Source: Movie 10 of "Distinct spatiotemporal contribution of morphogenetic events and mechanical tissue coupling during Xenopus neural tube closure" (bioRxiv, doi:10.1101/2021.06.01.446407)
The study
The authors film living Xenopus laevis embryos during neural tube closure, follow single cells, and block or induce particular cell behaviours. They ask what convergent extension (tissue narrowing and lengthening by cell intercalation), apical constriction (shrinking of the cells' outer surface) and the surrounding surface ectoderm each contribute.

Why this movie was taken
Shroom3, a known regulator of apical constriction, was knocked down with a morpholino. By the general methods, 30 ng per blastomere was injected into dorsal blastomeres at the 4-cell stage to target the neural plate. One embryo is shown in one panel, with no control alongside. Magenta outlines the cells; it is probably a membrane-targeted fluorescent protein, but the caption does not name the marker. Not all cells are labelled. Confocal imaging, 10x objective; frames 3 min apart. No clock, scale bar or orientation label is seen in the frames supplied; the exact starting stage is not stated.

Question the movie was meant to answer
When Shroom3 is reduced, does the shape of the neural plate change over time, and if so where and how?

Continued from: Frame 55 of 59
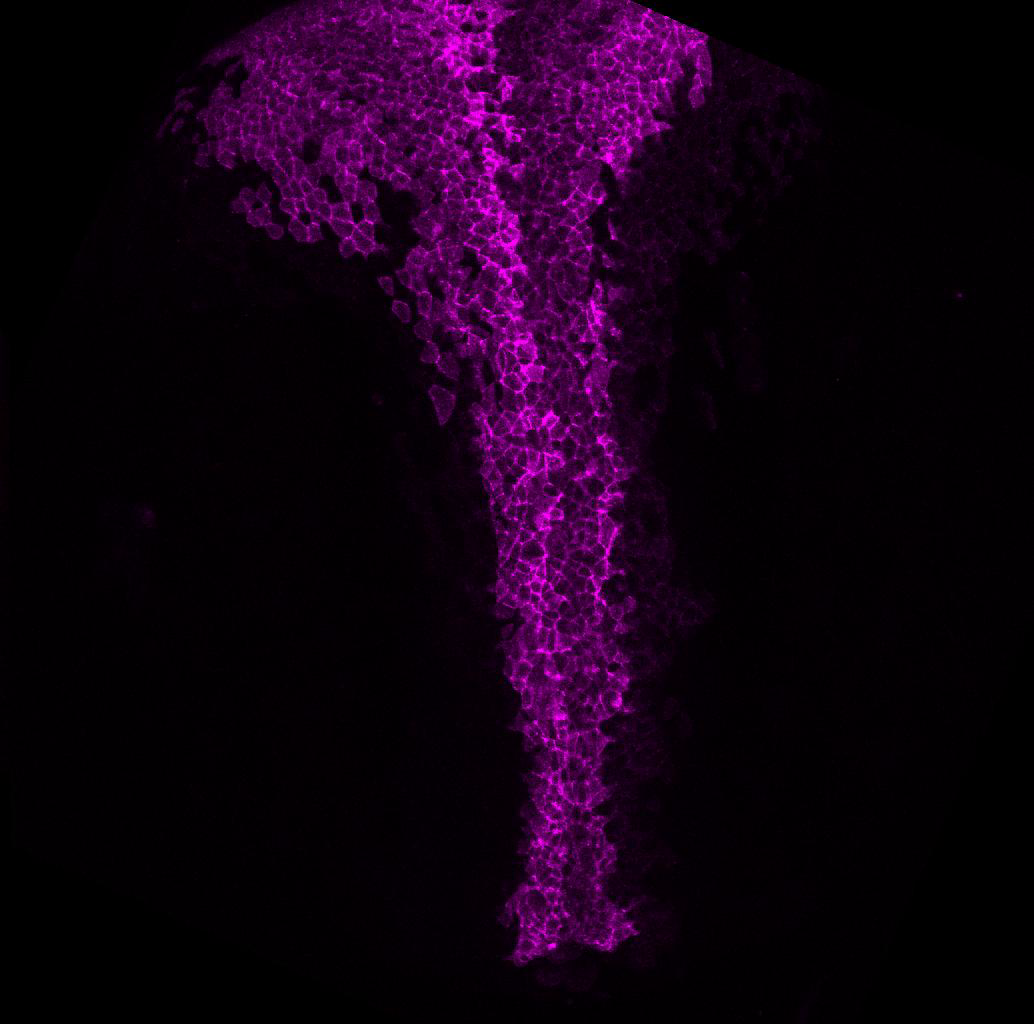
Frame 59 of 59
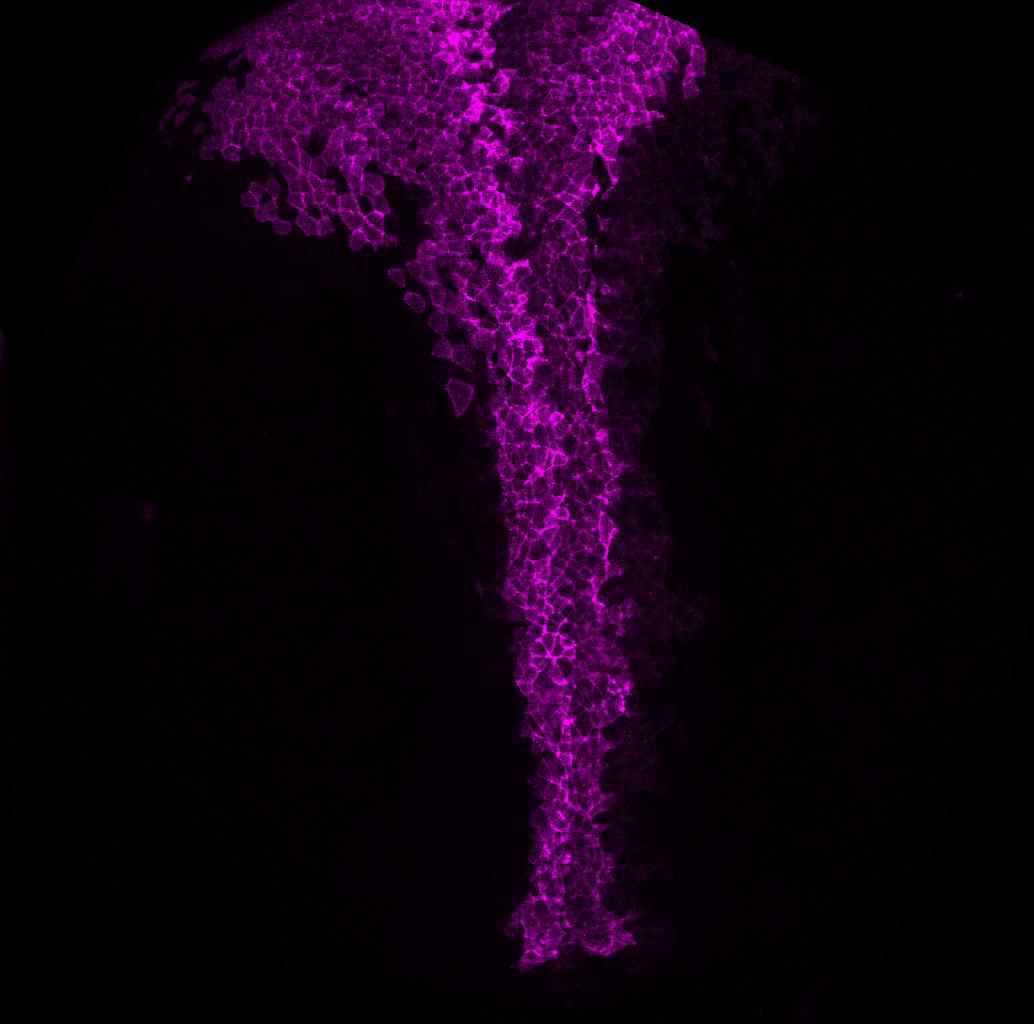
Convergent extension continues to the end of the recording under Shroom3 knockdown. In these last 12 minutes trunk cells on opposite flanks come another 5-11% closer, while the widest brain plate loses only about 2%. Near the shoulders both flanks move inward, and scattered marginal cells travel steadily toward the midline and slightly headward; rear-trunk cells and the tail edge shift a little backward.

On one shoulder, the gap beside the labelled plate closes to a thin line and the adjacent marginal cells become very slender. Dim cells just outside it appear drawn toward the border, most simply because the converging plate pulls them, or because the border tilts into a shallow fold; in other work the ectoderm's inward movement is passive [PMC9868421].

Taken together, the same cells leave the trunk at roughly a third of its starting width and the widest brain plate at nearly three quarters. After almost three hours no folds have met: the brain plate is broad and open, and the trunk is a narrow strip still exposed at the surface. In a normally closing embryo over the same span (Movie 8), the trunk shuts to a line and its brain plate folds nearly meet. Convergence thus proceeds with reduced Shroom3, whereas closure of both regions, and most brain-plate narrowing, needs the missing activity, probably apical constriction. Knockdown strength remains unverified here.

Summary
The neural plate narrows and lengthens by cell intercalation toward the midline. Shroom3 normally helps actomyosin shrink the cells' outer surfaces so that the sheet bends. With Shroom3 knocked down, convergent extension continues throughout the 174 minutes at a nearly constant pace: trunk cells on opposite flanks come about 10-17% closer every 24 minutes, ending at three quarters of their starting separation by 45 minutes, between a half and two thirds by 90 minutes and about a third at the end. The unlabelled near-midline cluster moves headward throughout, and from about frame 39 rear-trunk cells move tailward, so the tissue between cluster and tail lengthens by roughly 70%. The widest brain plate keeps 70-75% of its width. No folds meet anywhere: the brain plate stays broad and the trunk remains an exposed strip. Some early sideways movement came from rolling. Single exchanges are hard to follow here, but the authors' close-up of this embryo from frame 45 onward (Movie 13) tracks a T1 exchange. Ectoderm pushing is unlikely to be the driver, since its inward movement is passive in other work [PMC9868421].

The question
Yes, the neural plate changes shape strongly, but by region: the trunk becomes a slender strip while the presumptive brain plate narrows modestly, and both stay open. Frames 1, 16, 31, 47 and 59 show this. Comparison with two normally closing embryos (Movies 8 and 9) adds the missing reference. For the first 60-90 minutes they narrow about as this embryo does, including the slower brain plate, so the early lag is normal. They then accelerate, to 26-42% per 24 minutes in the trunk and 13-38% across much of the brain plate, as apices shrink and folds come together. The knockdown embryo never accelerates, and keeps converging after the time when the authors say closure is normally complete (about frame 45). This fits convergent extension surviving Shroom3 reduction while apical constriction and closure fail. Starting stages were not matched exactly, another embryo (Movie 7) closes more slowly, and this is a single knockdown embryo. The foremost plate leaves the view from about frame 16 onward, and the labelled border may not be the plate's border.

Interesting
1. Visible surface is lost mainly in the rear trunk. In the front trunk, narrowing to about 0.4 is mostly balanced by a 1.7- to 2-fold lengthening. In the rearmost trunk, cells converge just as much but separate hardly at all along the axis, so about 60% of the projected surface disappears. Residual apical constriction is one explanation, since most rear-plate cells lacking Shroom3 still constrict in Xenopus tropicalis [PMC9010020]; hidden folding, tilting or fading of dim margins are others. A bright midline line there at frame 59 might mark a groove. The mismatch is fairly certain, its cause is not. Segmenting cells in 3D would separate these explanations.

2. Some marginal apices on one shoulder look larger and rounder in frames 47 and 59 than earlier, although rough outlines show no rise for that shoulder as a whole. Weakly contractile cells may be stretched; anterior Shroom3-mutant cells often dilate [PMC9010020]. Or the cells may have turned toward the viewer. Confidence is low. Curvature-corrected tracking, laser cuts and Shroom3 rescue would test this.

3. By frame 47 the tail end flares wider than the trunk just ahead of it, although it was not clearly flared at frame 31. Attachment near the closing blastopore might resist convergence. The shape is clear, the mechanism a guess. Comparing controls that show the tail and cutting the tissue there would test anchoring.

